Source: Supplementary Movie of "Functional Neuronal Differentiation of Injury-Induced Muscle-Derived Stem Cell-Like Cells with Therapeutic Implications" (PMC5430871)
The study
The authors isolate slow-adhering cells (called iMuSCs) from tibialis anterior muscles of female C57BL/6J mice four days after a laceration injury, and test which cell types they can become in culture and what they do when injected into the muscles of dystrophic mdx mice.

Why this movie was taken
It belongs to the test of muscle differentiation. iMuSCs were grown in suspension for 7 days in neural stem cell medium as floating clusters (neurospheres), then plated on a coated surface in low-serum muscle differentiation medium (DMEM with 2% horse serum) for up to 14 days. The movie appears to show such a plated culture; the exact day is not stated. It is a single greyscale transmitted-light view, with no fluorescent marker and no colour code. There is no printed clock or scale bar, and the frame interval and magnification are not given.

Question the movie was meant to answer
What form do the cells take in this culture, and do any of them move or change shape during the recording, and if so where and in what pattern?

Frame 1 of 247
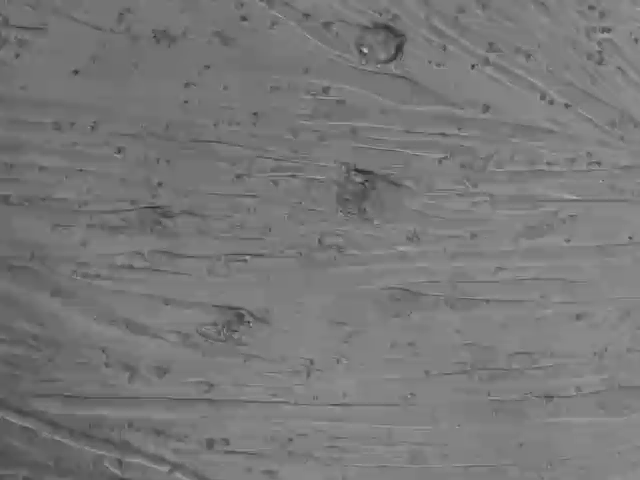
The iMuSC-derived cells have left their floating clusters and now form a dense, attached sheet of long, thin cells lying side by side. Most run along one shared axis, while bundles at two opposite corners cut across it obliquely, as locally aligned domains do when crowded elongated cells meet. Many edges run a long way without a clear break, which fits myotubes: in low serum, myoblasts are known to leave the cell cycle, align and fuse into multinucleated tubes. Without a marker, and with nuclei and striations unresolved, some could equally be unfused spindle-shaped myoblasts or fibroblast-like cells.

A rounded, refractile body near one oblique bundle and two irregular, raised clumps within the sheet are probably detached or dying cells, or remnants of plated neurospheres. The small scattered specks are probably cell debris.

In mature myotubes, an action potential releases calcium from the sarcoplasmic reticulum, and the calcium lets myosin pull on actin in assembled sarcomeres; cultured myotubes can do this spontaneously. The movie can test whether any cells here shorten, and whether they do so singly or together. Contraction should be brief and repeated along the cell axis, unlike slow crawling. One frame shows the arrangement but cannot show whether the cells are active.

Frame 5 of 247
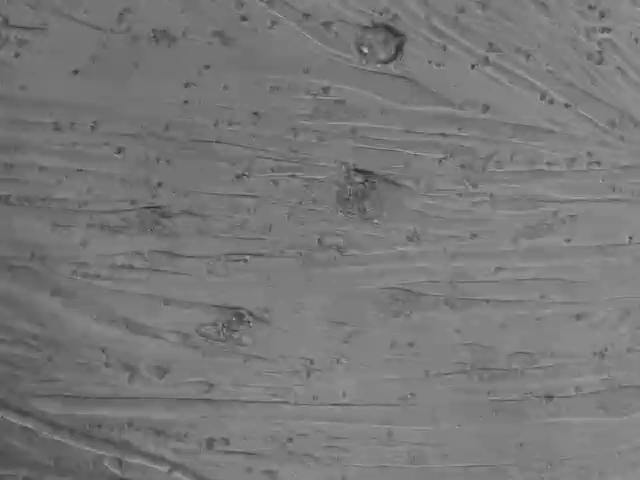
The rounded body is already moving over these first frames. It sits nearer the oblique bundle in frames 1, 3 and 5 and farther from it in frames 2 and 4, a to-and-fro of about 2% of its width. Frames 1 and 5 catch it in the same phase, so comparing only those two would make it look still. A reversal this quick is not crawling. It is the kind of brief, repeated pull expected when a myotube under or beside the body shortens and relaxes, though a loosely held body rocking in the medium is not yet excluded.

The long cells of the main band and oblique bundles show no resolvable shortening, and the debris on them stays put. The image is so heavily compressed here that small twitches in them could not be seen, so their apparent rest is not evidence of inactivity. The grainier texture of the central clump comes with a general sharpening of the image, so it is not evidence of blebbing or cell death.

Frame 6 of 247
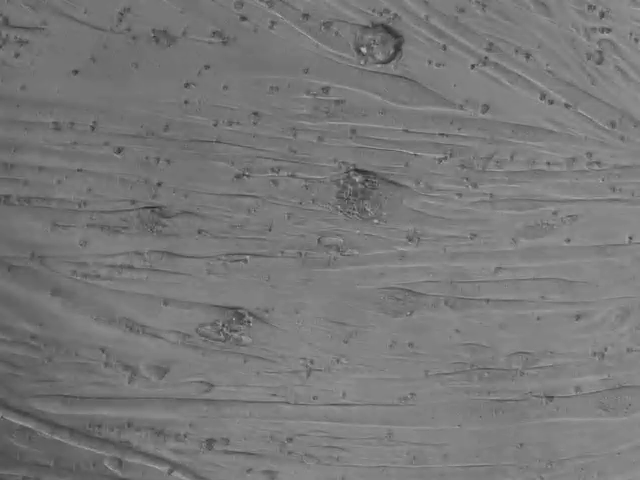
The rounded body swings away from the oblique bundle again within this single frame step, by about 2% of its width, while the debris on neighbouring cells stays in place. This continues the to-and-fro of the preceding frames, so it counts as a real displacement of the body. A pull from a shortening cell attached to it would do this; rocking in the medium is still possible.

The apparent change within the band is a refresh of the compressed image, not growth or fusion. It does show the cells better: edges that looked broken now run on continuously, and below the rounded body one broad cell tapers to a narrow end. This modestly strengthens the case for long myotubes, although closely apposed spindle cells could look the same, since nuclei and striations are still unresolved. The elongated cells keep their length and course at this resolution, which is still too coarse to exclude small twitches.

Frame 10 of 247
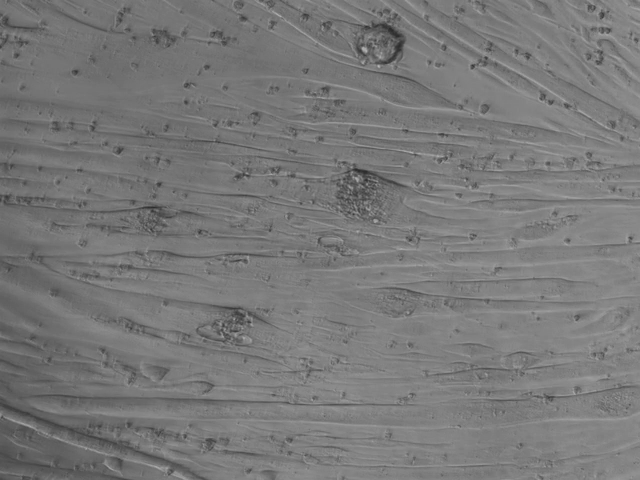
Twitching now shows in a second place. As the image sharpens, the central granular cell and the other granular clump, nearer the opposite oblique bundle, jerk along the cell axis together at frame 9 and are back at frame 10. The shift is under 1% of the field of granules, and the oblique bundles do not share it, so it is not a stage jolt. One-frame recoil along the axis fits a contraction: in muscle, calcium release lets myosin pull on actin, and calcium reuptake lets the cell lengthen again. Calcium is not imaged here. The rounded body keeps moving to and fro as well.

The central clump now resolves into fine granules that thin out into smooth cytoplasm on one side. This weakens my earlier reading of the clumps as dying cells or neurosphere remnants: the central one could be a flat, living cell with vesicles or lipid droplets around its nucleus. Since it moves with the twitch, it is either part of a contracting myotube or attached to one. The broad tapering cell and the oblique bundles show no visible shortening.

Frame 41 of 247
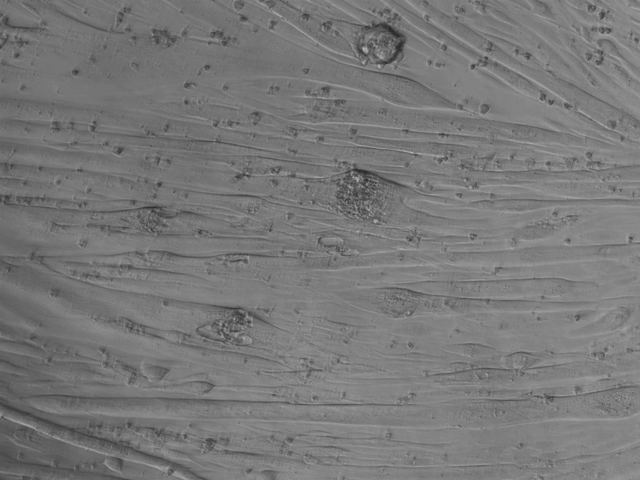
Several cells are twitching repeatedly over this stretch, each group to its own beat. The rounded body goes to and fro about every second frame, some fifteen times, by 3 to 4% of its width. The central granular cell and the other granular clump jerk together about eleven times, less regularly. A third cell, with a fainter granular swelling and a long thin tail, jumps along its axis about every third frame, and a cell in line with it at the field edge moves with it. Fainter still, one very long cell near the far oblique bundle moves about every three and a half frames. The frames are too sparse to give true rates, and the faster rhythms may be undersampled.

Rocking in the medium or a shaking stage would move neighbours in step. Here the rhythms differ and the oblique bundles stay still, so the cells must generate the motion themselves, and spontaneous myotube contraction is the best explanation. Wild-type mouse myoblasts are known to fuse into myotubes that twitch in culture [PMC3053373]. Each twitch relaxes fully, so there is no maintained contracture.

The broad tapering cell and both oblique bundles show no resolvable twitch.

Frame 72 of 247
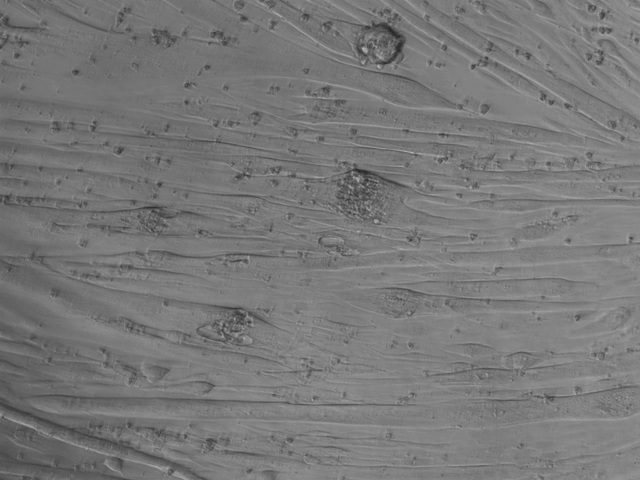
The independent twitching goes on. The rounded body makes about fourteen excursions, the central granular cell and its partner clump about nine, the cell with the long tail about ten, and the very long cell about nine. The granular cell and its partner move in the same frames every time, although quiet cells lie between them. Differentiated myotubes are reported to lose connexin 43, the main gap-junction protein [PMC1513252], so a shared cytoplasm after fusion, perhaps joined outside the field, is a more likely link than gap junctions. That remains a guess, and a shared mechanical pull is also possible.

The granular cell shows how the force acts. Its granules move most, the displacement falls off along the cell on the side away from its smooth cytoplasm, and the smooth side is stretched. The stretch away from the smooth side is therefore the part that shortens, and the granules are carried toward it. They return to the same places after each twitch, with no blebbing or breakdown.

Both oblique bundles keep their length and course. The broad tapering cell does not twitch visibly, but the debris at its tip has begun to creep very slightly toward the cell body.

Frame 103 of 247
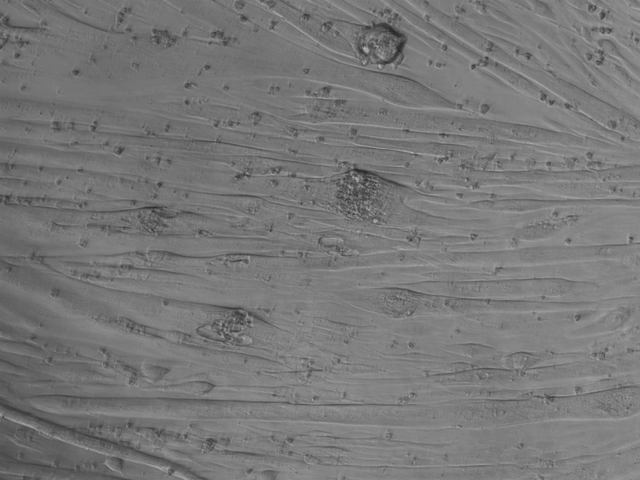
Twitching continues in the same groups, each keeping its own beat. The rounded body makes about fifteen excursions here. It spends most of each cycle on the side nearer the oblique bundle and is drawn away for roughly a quarter to a third of it, so the movement has a repeatable waveform, unlike random rocking. Its swing seems to fade and recover every eighteen frames or so, because the beat falls slightly short of once per two frames; this does not show the pull weakening.

The body also changes slowly at its surface. The translucent bulge on the flank facing the bundle has been enlarging and is starting to spread toward the lower edge. This fits a slow bleb, in which membrane lifts off the actin cortex, and it is separate from the fast to-and-fro.

The central granular cell and its partner clump twitch together about twelve times and return to the same granule pattern. The oblique bundles stay quiet, and the debris at the tip of the broad tapering cell continues to creep slowly toward the cell body.

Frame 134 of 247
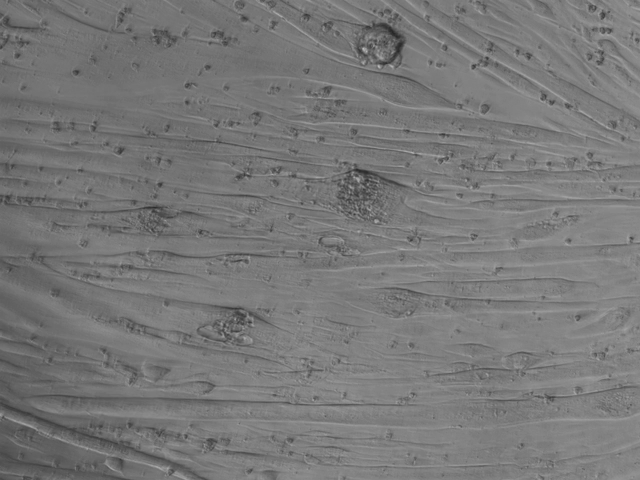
The twitching groups are still active past the middle of the recording: about fourteen excursions of the rounded body, eleven shared twitches of the two granular regions, ten of the cell with the long tail, and nine of the very long cell. That last cell is the clearest case of shortening, because when it twitches its two halves move toward each other, as contraction along its axis requires. The shift is tiny compared with its length.

The rounded body is also being reshaped slowly. The translucent bulge on its flank has slid round toward the lower edge and is merging with the small lobe there. One lobe can therefore be followed as it changes, which supports slow blebbing of the surface alongside the fast pull. A membrane fold rolling under as the body tilts could look similar.

The central granular cell keeps its granule pattern after every twitch, with no breakdown or resolvable vesicle traffic. The oblique bundles show no twitch.

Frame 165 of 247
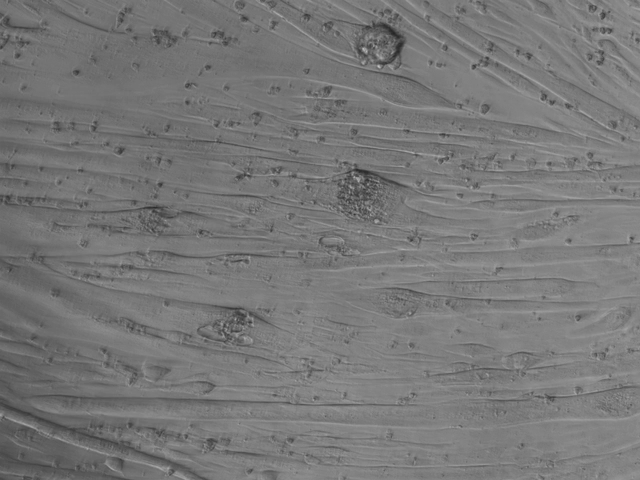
The same cells go on twitching two-thirds of the way through, with no sign of tiring: about fifteen excursions of the rounded body, thirteen of the paired granular regions, ten of the cell with the long tail and nine of the very long cell. Each tail-cell twitch draws its granular swelling along the axis toward the tail and bows the long edge of the tail slightly sideways, while the part of the tail farther along barely moves along the axis. The stretch between them must therefore shorten, by roughly 1%. This is local shortening of one elongated cell, not a sheet-wide contraction.

The rounded body's flank is now nearly smooth, and the translucent lobe has gathered along the lower edge, so the slow surface change has continued in one direction. The central granular cell keeps its outline and lower bright granule between twitches.

The debris at the tip of the broad tapering cell has crept farther toward the cell body while most debris elsewhere keeps its relative position. The tip may be retracting slowly, or the cell surface may be carrying the debris rearward.

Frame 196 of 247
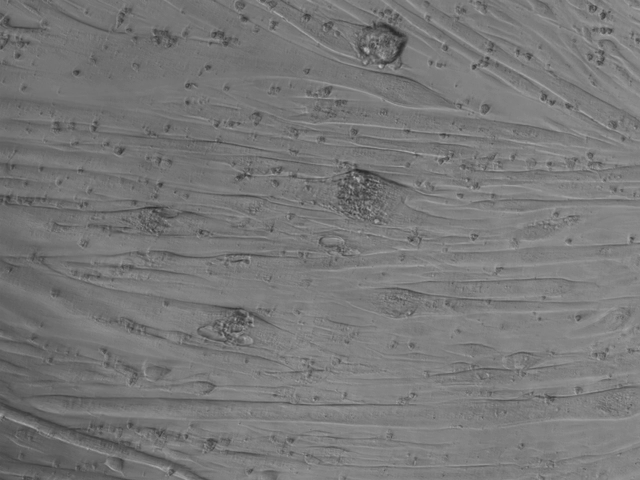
The rounded body is nearer the oblique bundle at the end of this stretch than at its start, but that is one phase of a rapid to-and-fro that repeats about fifteen times here. The lower lobes shift with it while debris on nearby cells holds its relative place. Displacement of the whole body explains this fast motion better than blebbing, and its steady beat fits a twitching cell attached to it. The cells beside it show no motion in step, so the puller is probably beneath it, or the body is itself a rounded-up myotube that is contracting; the movie cannot tell these apart.

Elsewhere the paired granular regions twitch together about eleven times, the tail cell nine and the very long cell ten, each on its own rhythm. The rhythms are not shared, so the sheet has several separate pacemakers and is not contracting as a unit.

A small lens-shaped cell near the opposite oblique bundle, which does not beat, has slowly rounded off its lower corner, which had been pulled out to a point. That is slow change at the cell edge, distinct from twitching. The oblique bundles remain quiet.

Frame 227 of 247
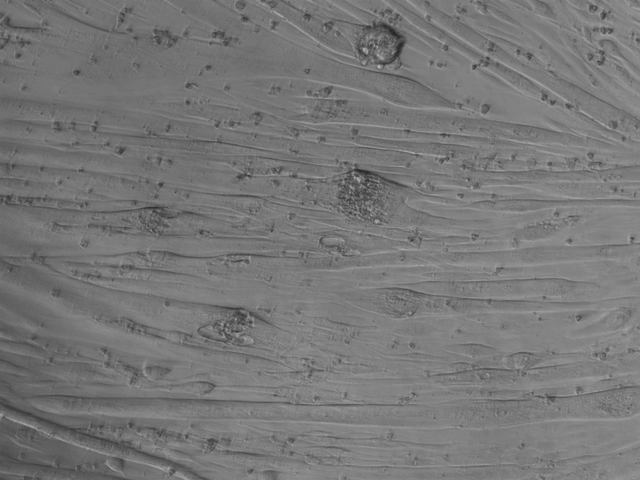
The rounded body happens to be in the opposite phase at the end of this stretch, drawn away from the oblique bundle after another fourteen or so excursions. Its rhythm has stayed almost unchanged through the recording, which favours an internal pacemaker: in myotubes, repeated depolarization would release calcium for each twitch, and its return to the sarcoplasmic reticulum would let cross-bridges release. Neither membrane voltage nor calcium is imaged here.

The other groups are also beating: about twelve shared twitches of the two granular regions, ten of the tail cell and nine of the very long cell. The tail cell's rhythm has slowed slightly since early in the recording, while the granular pair has been less regular throughout, so the cells are being paced separately.

Dark folds now cross the small lens-shaped cell near the far oblique bundle, continuing its slow change of shape. The debris at the tip of the broad tapering cell has crept back by over a third of its own width since the start. The oblique bundles show no visible shortening.

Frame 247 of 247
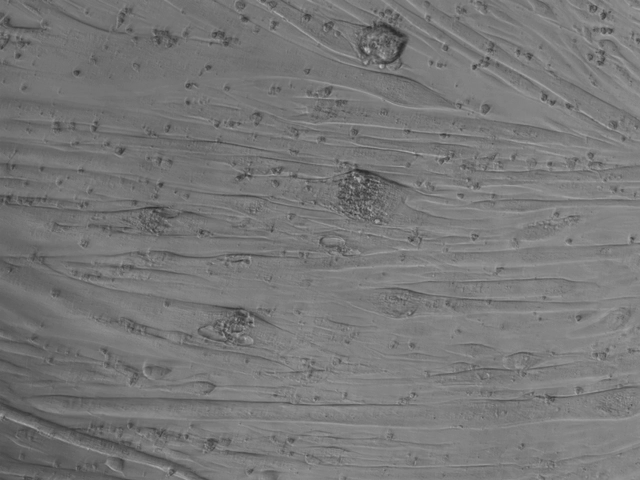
The twitching continues to the last frame. The rounded body makes about nine more excursions and ends nearer the oblique bundle, the paired granular regions twitch together about eight times, the tail cell five and the very long cell six. These groups kept separate beats from the first frames in which each could be resolved, and they relaxed between twitches.

Spontaneous contraction of differentiated myotubes is now the best explanation. Fluid rocking or vibration would not give neighbouring cells different rhythms, or make one long cell's halves move toward each other. External pacing would probably have imposed one beat. C2C12 mouse myotubes are also known to contract spontaneously after long differentiation [PMC6555731]. The movie does not report calcium, striations or fusion, so the molecular cause is inferred.

The movie therefore shows a dense, aligned sheet in which a minority of cells twitch, mostly along their length, in several uncoordinated groups, while the oblique bundles and many other cells show no visible movement. Those quiet cells could be immature myotubes, unfused myoblasts or fibroblasts; sarcomere staining or calcium imaging would tell.

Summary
The injured-muscle-derived cells form a dense, attached sheet of long, thin cells. Most lie parallel, with oblique bundles at two opposite corners. In low serum, myoblasts are known to align and fuse into myotubes, in which calcium release lets myosin pull on actin. This movie shows alignment and contraction-like twitching; fusion, sarcomeres and calcium are not resolved.

At least four sites twitch throughout, each with its own rhythm. The rounded body beside one oblique bundle moves to and fro from frame 1, about every 2.1 frames, by 3 to 4% of its width. The central granular cell and a second granular clump jerk together, less regularly, roughly every 2 to 3 frames. A cell with a granular swelling and a long tail twitches about every 3.2 frames, together with a cell in line with it, and one very long cell about every 3.4 frames. These are apparent intervals: the frame interval is unknown and faster beats may be undersampled. The oblique bundles show no twitch. A slow, even offset of the whole field is stage or image drift, not migration.

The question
The movie answers this. The cells are elongated and closely aligned, and a minority of them move: they twitch, mostly along the cell axis, in separate groups and without a sheet-wide beat. In the very long cell the two halves move toward each other, and in the tail cell a stretch shortens by roughly 1%, so these are contractions and not passive rocking. The different rhythms argue against vibration, fluid flow or a common external pacing. Spontaneous twitching is known for mouse myotubes in culture [PMC3053373], so this supports functional muscle differentiation in part of the culture. Slow changes also occur: a bleb-like lobe on the rounded body moves from its flank to its lower edge (about frames 72 to 196), a small lens-shaped cell rounds off and folds, and debris at the tip of the broad tapering cell creeps toward the cell body.

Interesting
1. Two granular regions, separated by quiet cells, twitch in the same frames. They could be parts of one fused cell joined outside the field, or be coupled electrically or mechanically. The synchrony is certain; the link is a guess. Dye injection into one and calcium imaging of both would tell.

2. The granular regions ride on or belong to contracting cells, and keep their granule pattern through every twitch. They could be swollen, nucleus-rich parts of myotubes or non-muscle cells being dragged. Staining for nuclei, lipid and myosin heavy chain would separate these.

3. The oblique bundles stay quiet beside active cells. They may be less mature, unfused or non-muscle, or their twitches may be too small to see. Calcium imaging with sarcomere staining afterward would decide, and blebbistatin, a myosin inhibitor, should stop the twitches elsewhere.

